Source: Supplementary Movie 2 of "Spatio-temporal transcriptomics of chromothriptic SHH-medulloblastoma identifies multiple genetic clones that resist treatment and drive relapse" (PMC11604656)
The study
The authors profile human medulloblastomas with and without chromothripsis (massive chromosome rearrangement), and patient-derived xenografts in mice. They also examine thin cell protrusions called tumour microtubes and use cultured cells to study calcium signalling.

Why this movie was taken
It belongs to a set of three, each with a different calcium indicator. Human DAOY medulloblastoma cells (p53-deficient, with chromothripsis) were grown as a 2D monolayer on Matrigel for three days, then loaded with Fluo-4 AM, a dye for intracellular calcium (green, brighter when calcium rises). No drug or other stimulus is mentioned. Single panel, confocal, 20x objective, 37 °C and 5% CO2. The printed clock runs from 00m00s to 04m56s over 86 frames, about 3.5 s per movie frame; the line above the clock lengthens as time passes. The original recording used 1.26 or 1.89 s per frame. Scale bar 100 µm.

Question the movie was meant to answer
Does intracellular calcium in individual cells of the monolayer change over time or stay constant, and if it changes, in which cells and with what time course?

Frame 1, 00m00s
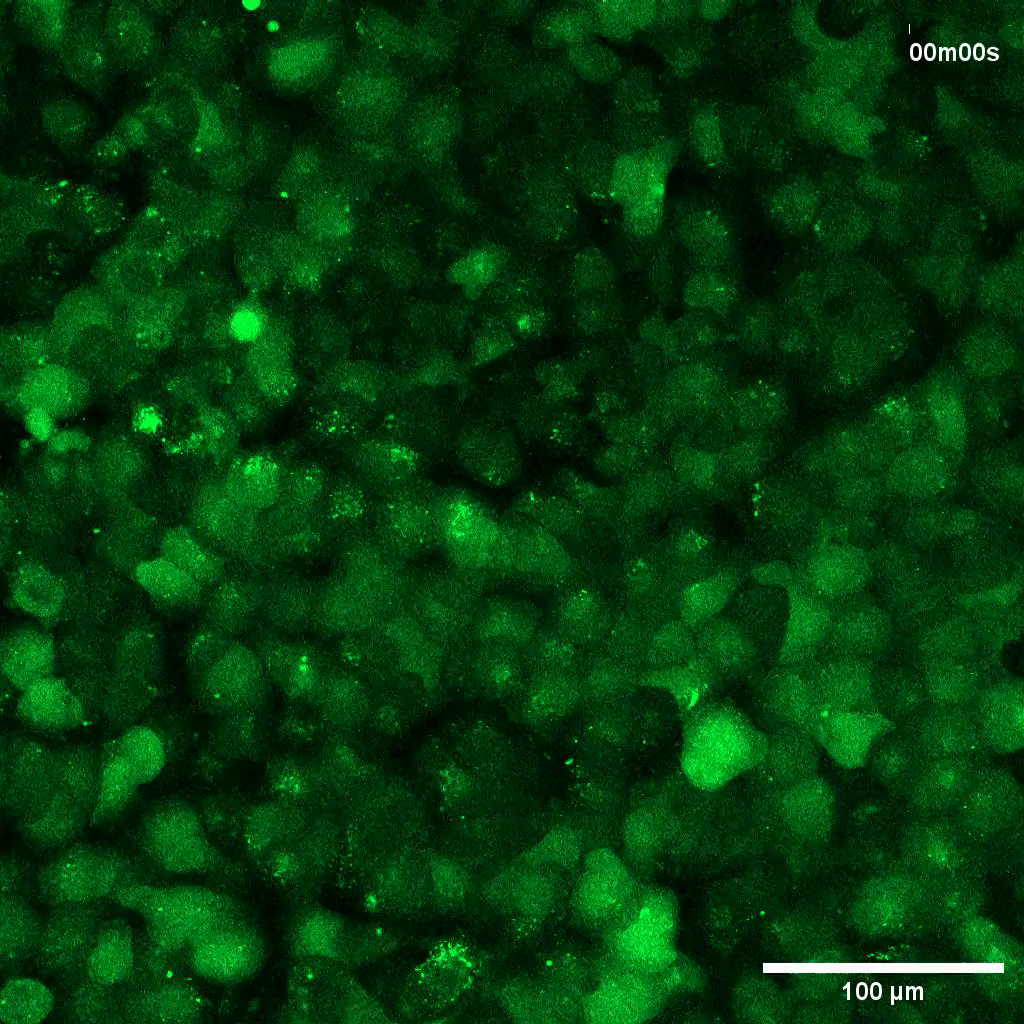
The DAOY medulloblastoma cells form a crowded, nearly confluent sheet, and the experiment asks whether their cytosolic calcium moves without any added stimulus. In cells generally, pumps hold free calcium near 100 nM by exporting it or packing it into the endoplasmic reticulum. Opening IP3 receptors or plasma-membrane channels lets it surge for seconds to minutes, and the signal can pass to neighbours through gap junctions or released ATP. Fluo-4 AM crosses the membrane, is trapped once esterases cleave it, and brightens when it binds calcium.

At this moment most cells give a dim, even signal through the cell body, which fits resting calcium, while a minority scattered through the sheet are brighter, including a large cell and a few small rounded ones. These could hold more calcium, but Fluo-4 is not ratiometric, so heavier dye loading or a thicker, rounded body would look the same; the small round cells may be detaching or dying. Clustered bright puncta beside some nuclei are probably dye caught in lysosomes or other vesicles, not local calcium release. One frame therefore gives each cell's baseline only; a calcium signal will have to appear as a change within the same cell.

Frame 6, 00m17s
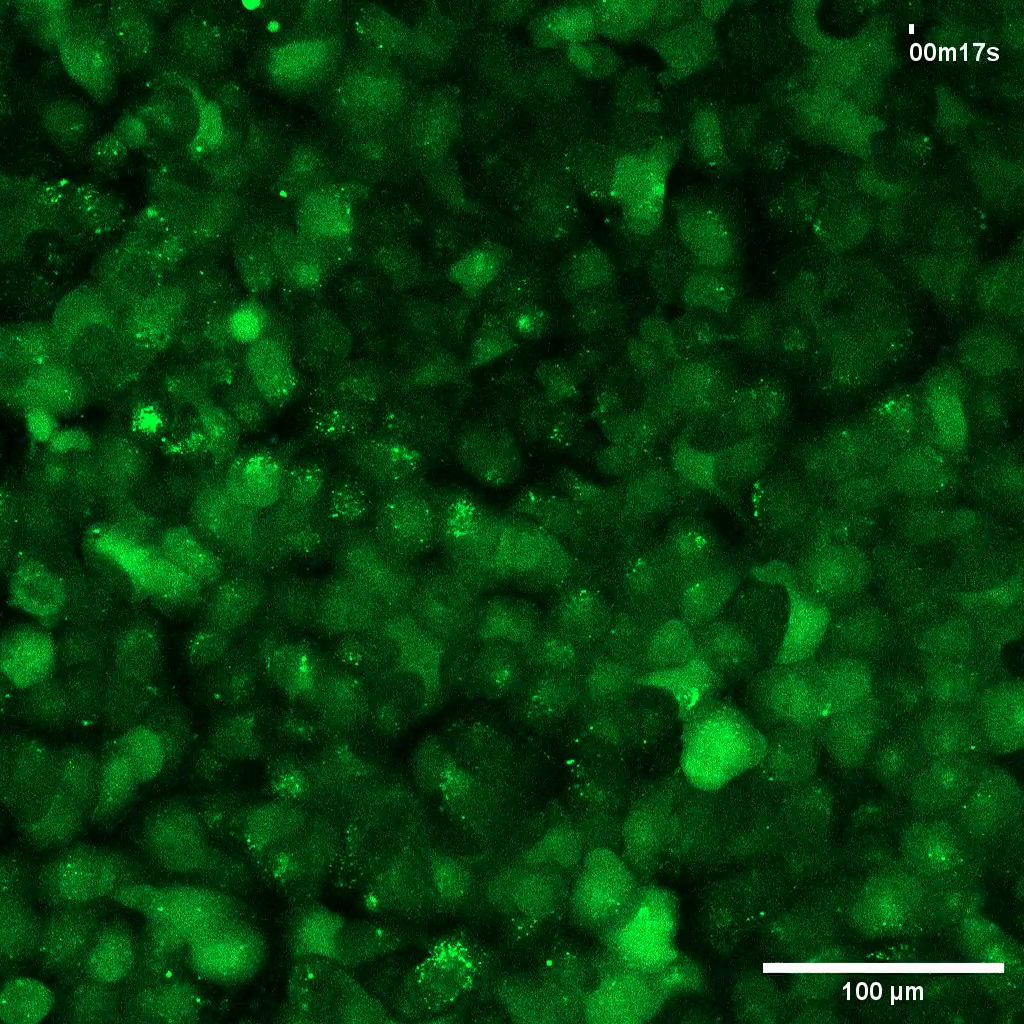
Individual DAOY cells are raising and lowering their cytosolic calcium with no added stimulus, each on its own schedule. A spindle-shaped cell beside the bright pair stays near baseline for about 10 s, rises faintly, then brightens sharply between 13 and 17 s. The tapered cell touching the large bright cell peaks by about 5–11 s and is already fading. Several cells that began bright have dimmed, so some starting brightness was the falling phase of earlier transients. One of these loses its diffuse signal but keeps its puncta, supporting trapped dye there.

A fast rise and slower fall would fit channel opening, probably IP3-receptor release from the ER, followed by SERCA and plasma-membrane pumps clearing the calcium, but Fluo-4 cannot identify the source. Cell outlines barely move, so shape or focus changes are unlikely causes. The large bright cell and round bodies stay steady, favouring dye load or thickness, though sustained high calcium remains possible. The active cells are scattered, with no wave crossing the sheet.

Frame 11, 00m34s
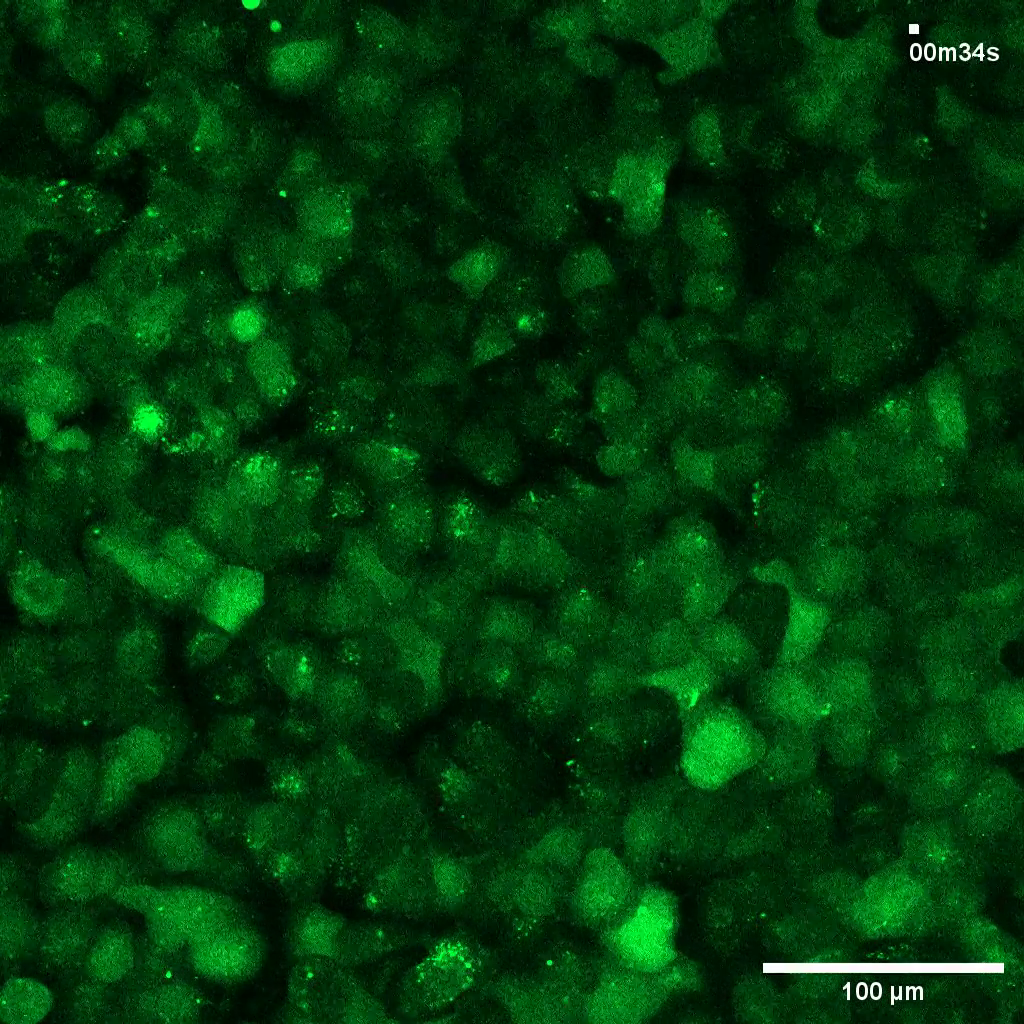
New DAOY cells begin calcium rises while earlier ones recover, so activity passes among scattered individuals rather than building across the sheet. A polygonal cell abutting the elongated cell that was bright at 17 s becomes faintly visible by 28 s, strengthens at 30 s and is bright at 34 s, while its outline holds. The elongated cell loses about half its rise by 28 s, then stops falling and holds a plateau to 34 s. A gap-junction or ATP signal could have linked them, but other neighbours stay quiet, so chance timing fits as well. Smaller rises appear in a few cells elsewhere.

Recovery is not one simple decline. The elongated cell's plateau needs entry or continued release to keep matching clearance, whereas a round cell at the sheet's left edge that peaked near 18 s is most of the way back to baseline by 28 s. The polygonal cell's stepwise climb also departs from a fast-rise, slow-fall pattern and could reflect release gradually outpacing clearance. Cells probably differ in how strongly SERCA and plasma-membrane pumps oppose entry or release. The large bright cell remains steady, as expected for dye load or thickness.

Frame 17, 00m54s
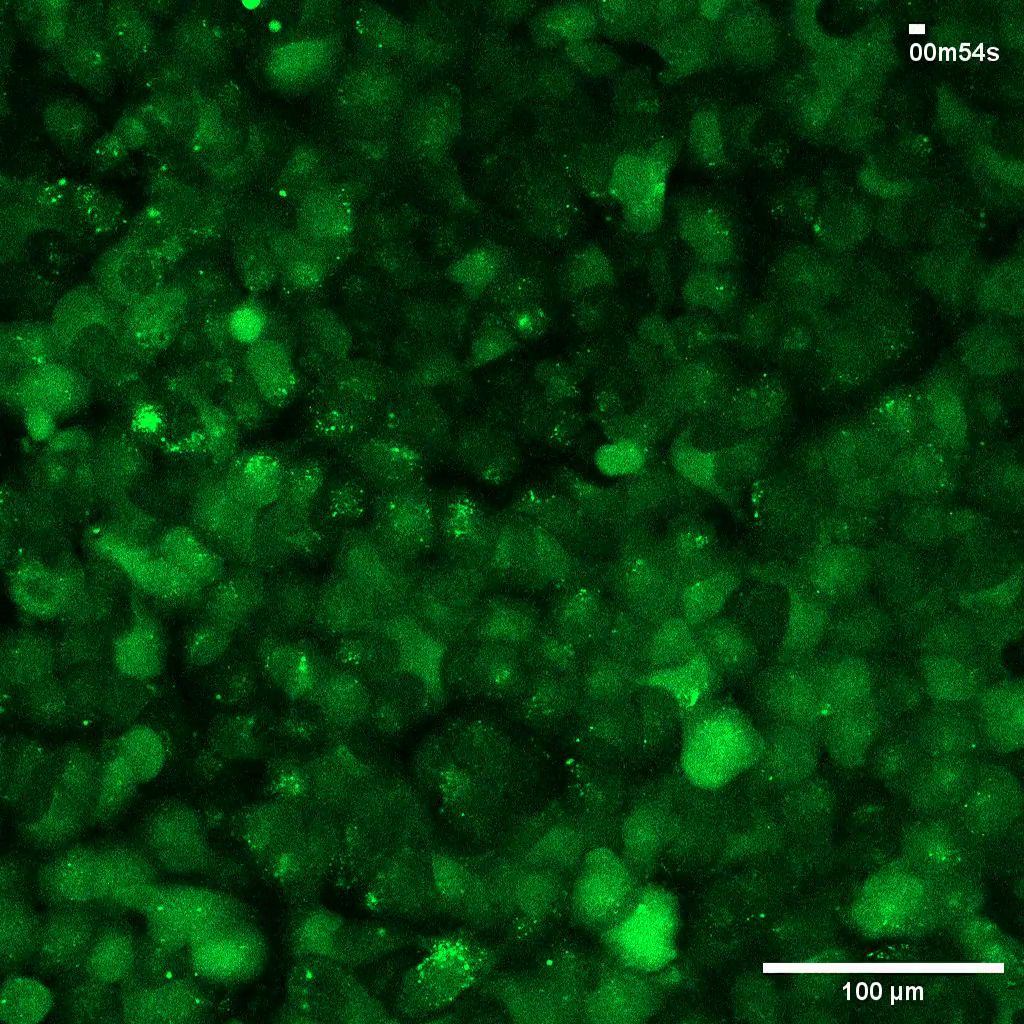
DAOY cells are now showing calcium signals of clearly different duration, so the sheet produces both brief transients and longer elevations. A small oval cell bordering the cell-free gap goes from dim to bright within 5 s, by 39 s, and is still high at 54 s. A star-shaped cell instead climbs over several seconds, peaks near 43 s and has lost about four fifths of its rise by 54 s. The polygonal cell from the last interval fades gradually and is near baseline by 51 s, while its elongated neighbour stays on its plateau. The tapered cell touching the large bright cell, never fully back at baseline, rises again by 51–52 s.

A plateau needs supply to keep matching clearance, perhaps store-operated entry through Orai channels after ER release, or slow pumping. The brief signal suggests that release stopped and SERCA and plasma-membrane pumps won, though Fluo-4 shows only the net result. A round cell just above the oval one, raised at 28–34 s, is dim by the time the oval brightens, and a cell near the fading polygonal one rises between 43 and 51 s. Handover is possible, but most adjoining cells stay quiet and no wave spreads.

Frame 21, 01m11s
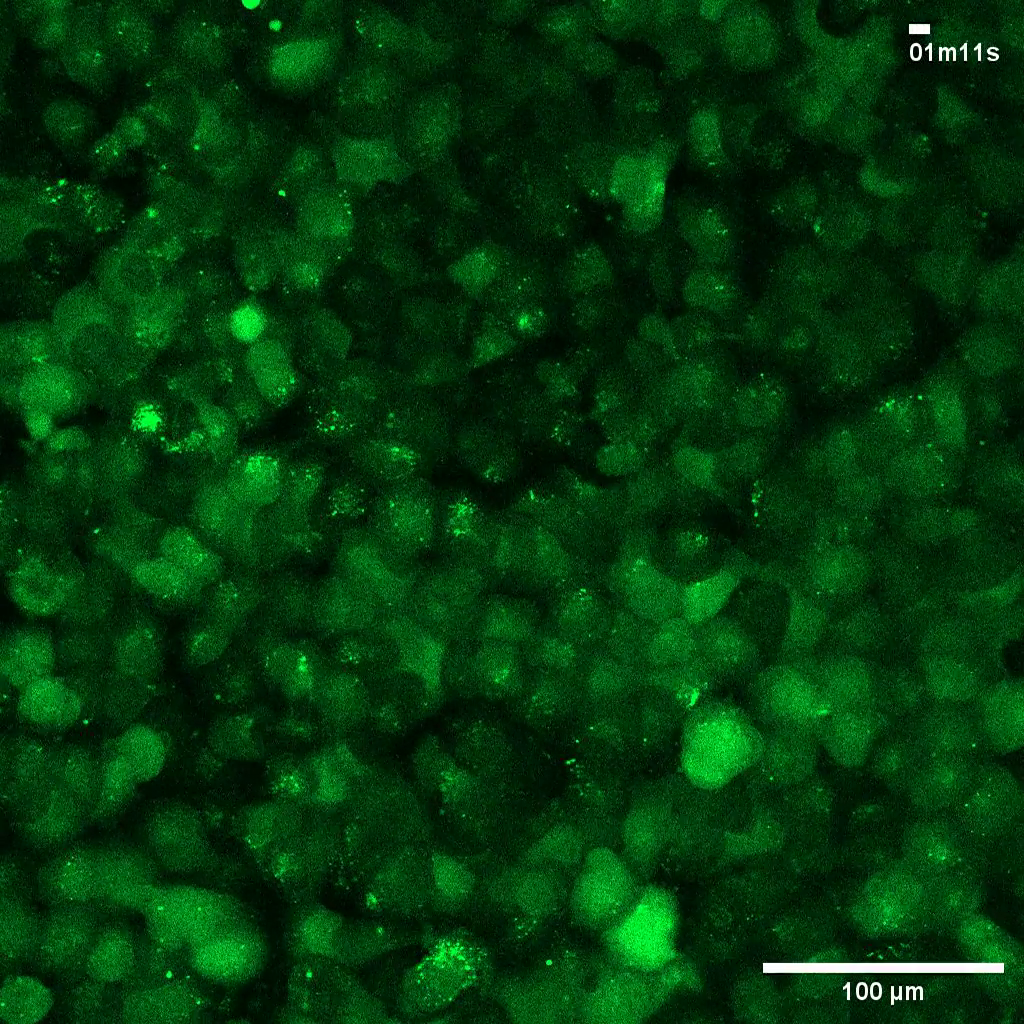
Neighbouring DAOY cells at the sheet's left edge raise calcium in close succession, the strongest hint so far of local coupling. The round cell that was bright at 17–18 s fires again: it is already brighter at 60 s, high at 64–66 s and fading by 71 s. The cell touching it rises only slightly by 64 s, then is bright at 66 s. A larger cell beyond them also rises by 64 s, before that middle cell peaks, and has dimmed again by 71 s. This order argues against a simple cell-to-cell chain. Released ATP acting on P2Y receptors and IP3 could produce such staggered starts, as could gap junctions or coincidence.

The response stays local. Far away, a polygonal cell near the large bright one climbs separately between 54 and 66 s, while the tapered cell between them loses its body signal by 71 s. The elongated left-side cell also leaves its plateau by 71 s.

The oval cell by the gap is about half recovered at 64 s and near baseline by 71 s, so its elevation lasted roughly 25 s. Its calcium supply probably waned and clearance caught up.

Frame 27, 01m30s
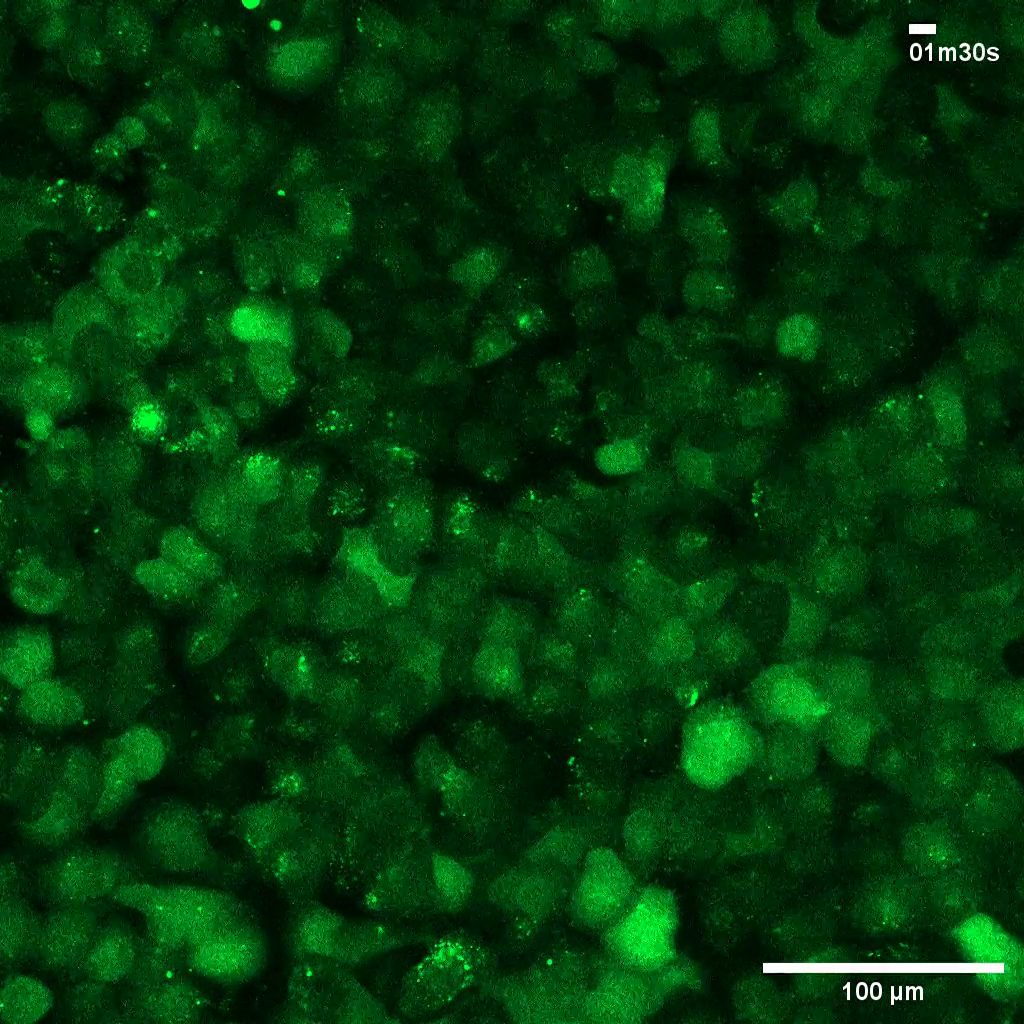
The oval DAOY cell beside the gap fires a second time, joining the left-edge round cell as a repeat signaller. It stays low until about 77 s, rises slightly by 81 s and is bright from 85 to 90 s, roughly 45 s after its first rise. The round cell just above it brightens first, at 73–77 s, and fades as the oval climbs, the same order as in their first episode. The two do not visibly touch, since a strip of dim sheet lies between them. Released ATP could bridge that distance, but two rounds cannot exclude coincidence.

Such spacing would fit IP3-receptor release followed by receptor recovery and ER refilling through SERCA, with store-operated entry replacing lost calcium.

The strongest rise belongs to a cell at the sheet's far lower edge, which climbs from about 81 s and is intense by 90 s. A cell touching the bright round body brightens by 81 s and remains high, as does an angular cell in mid-sheet. A separate round cell lights up only by 90 s, while the polygonal cell bright at 64–71 s has dimmed. Activity remains scattered, without a sheet-wide wave.

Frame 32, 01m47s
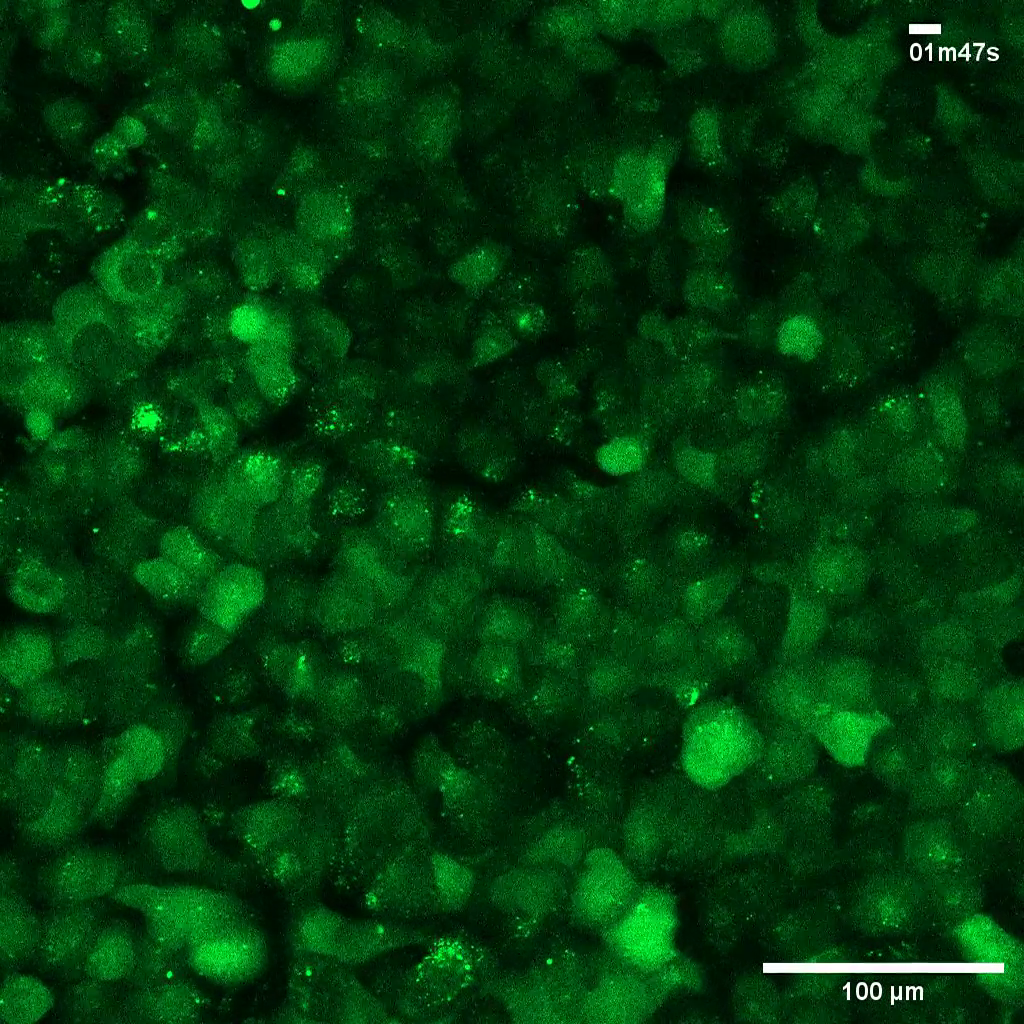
DAOY cells keep firing and recovering on separate schedules, with both a possible handover and an apparently independent rise in this interval. The polygonal cell wedged against a bright pair, last active at 34–39 s, is near baseline at 94 s, bright by 102 s and still high at 107 s. The pair barely changes, and the elongated neighbour that was bright before its first signal stays dark, so neither is needed to set it off. That fits release inside this cell, probably through IP3 receptors, with slow clearance or continued entry holding calcium up.

Near the large bright cell, by contrast, one cell is fading by 94–96 s and its neighbour climbs gradually to become bright by 107 s. This is another fading-then-rising sequence between neighbours, compatible with local ATP or gap-junction signalling, but still correlation only.

The far lower-edge cell peaks near 94 s and is declining by 107 s. The angular mid-sheet cell sinks slowly towards baseline. The left-edge round cell spikes again at 102–103 s and dims with the cell below it by 107 s. The oval cell by the gap weakens around 94–96 s but is bright again at 107 s, suggesting renewed release rather than a clean return to rest.

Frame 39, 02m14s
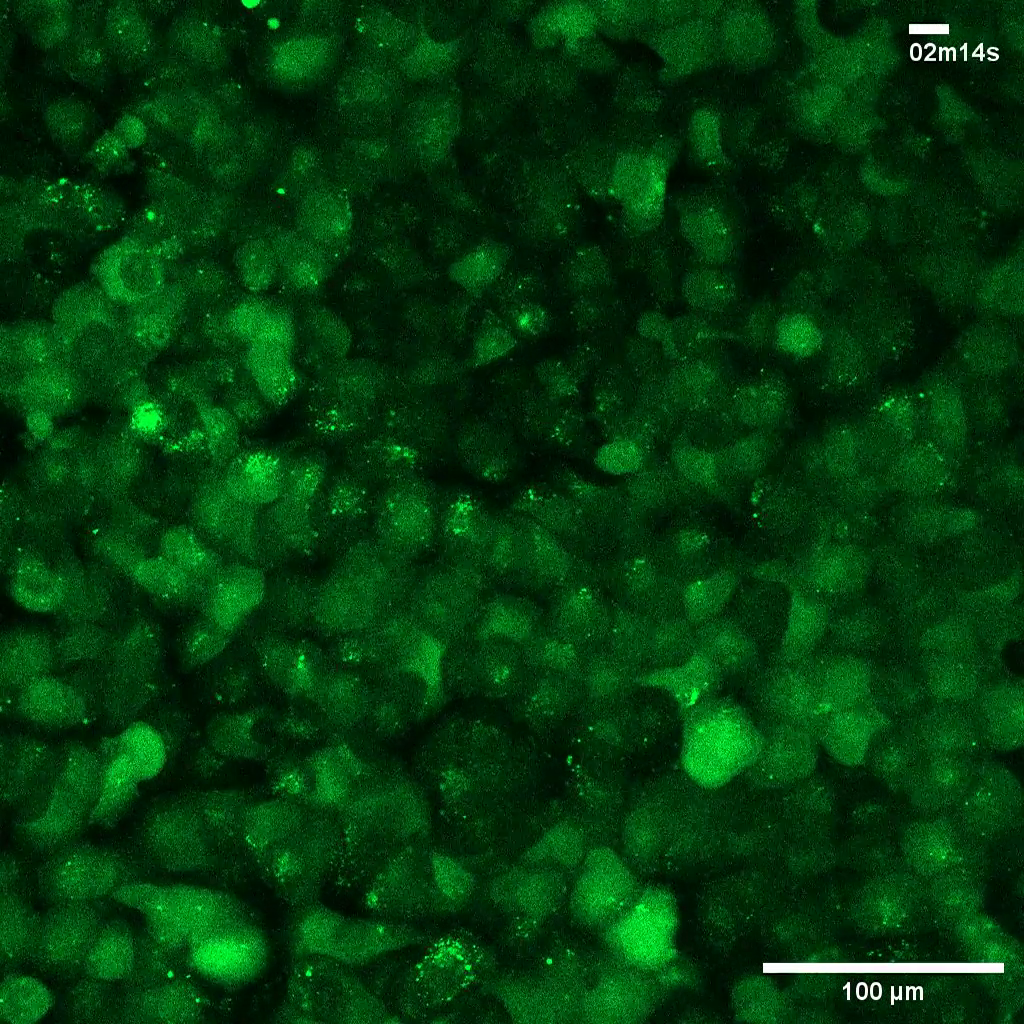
The oval DAOY cell beside the gap keeps cycling, which makes it one of the clearest repetitive signallers in the sheet. Its calcium drops to near baseline by 119–124 s, rises again by 130 s and is already falling at 134 s. The peaks since 85 s look closer together than the first two, so this is irregular spiking rather than a fixed clock. That would suit IP3 receptors that reopen once they recover and the ER has partly refilled. The round cell above it brightens at 113–119 s, after one oval peak and before the next.

At the left edge, the round cell wavers on a raised level with a small peak near 119 s, and its lower neighbour follows, strongest near 124 s. This fits local ATP or gap-junction coupling, without proving it. The tapered cell against the large bright cell and the star-shaped mid-sheet cell both fire again around 119–120 s, though far apart, so shared timing alone is weak evidence of coupling.

One small round body stays bright through 124 s, then dims by 130 s. Sustained calcium may therefore explain some bright round bodies I attributed to dye or thickness, although slight detachment remains possible.

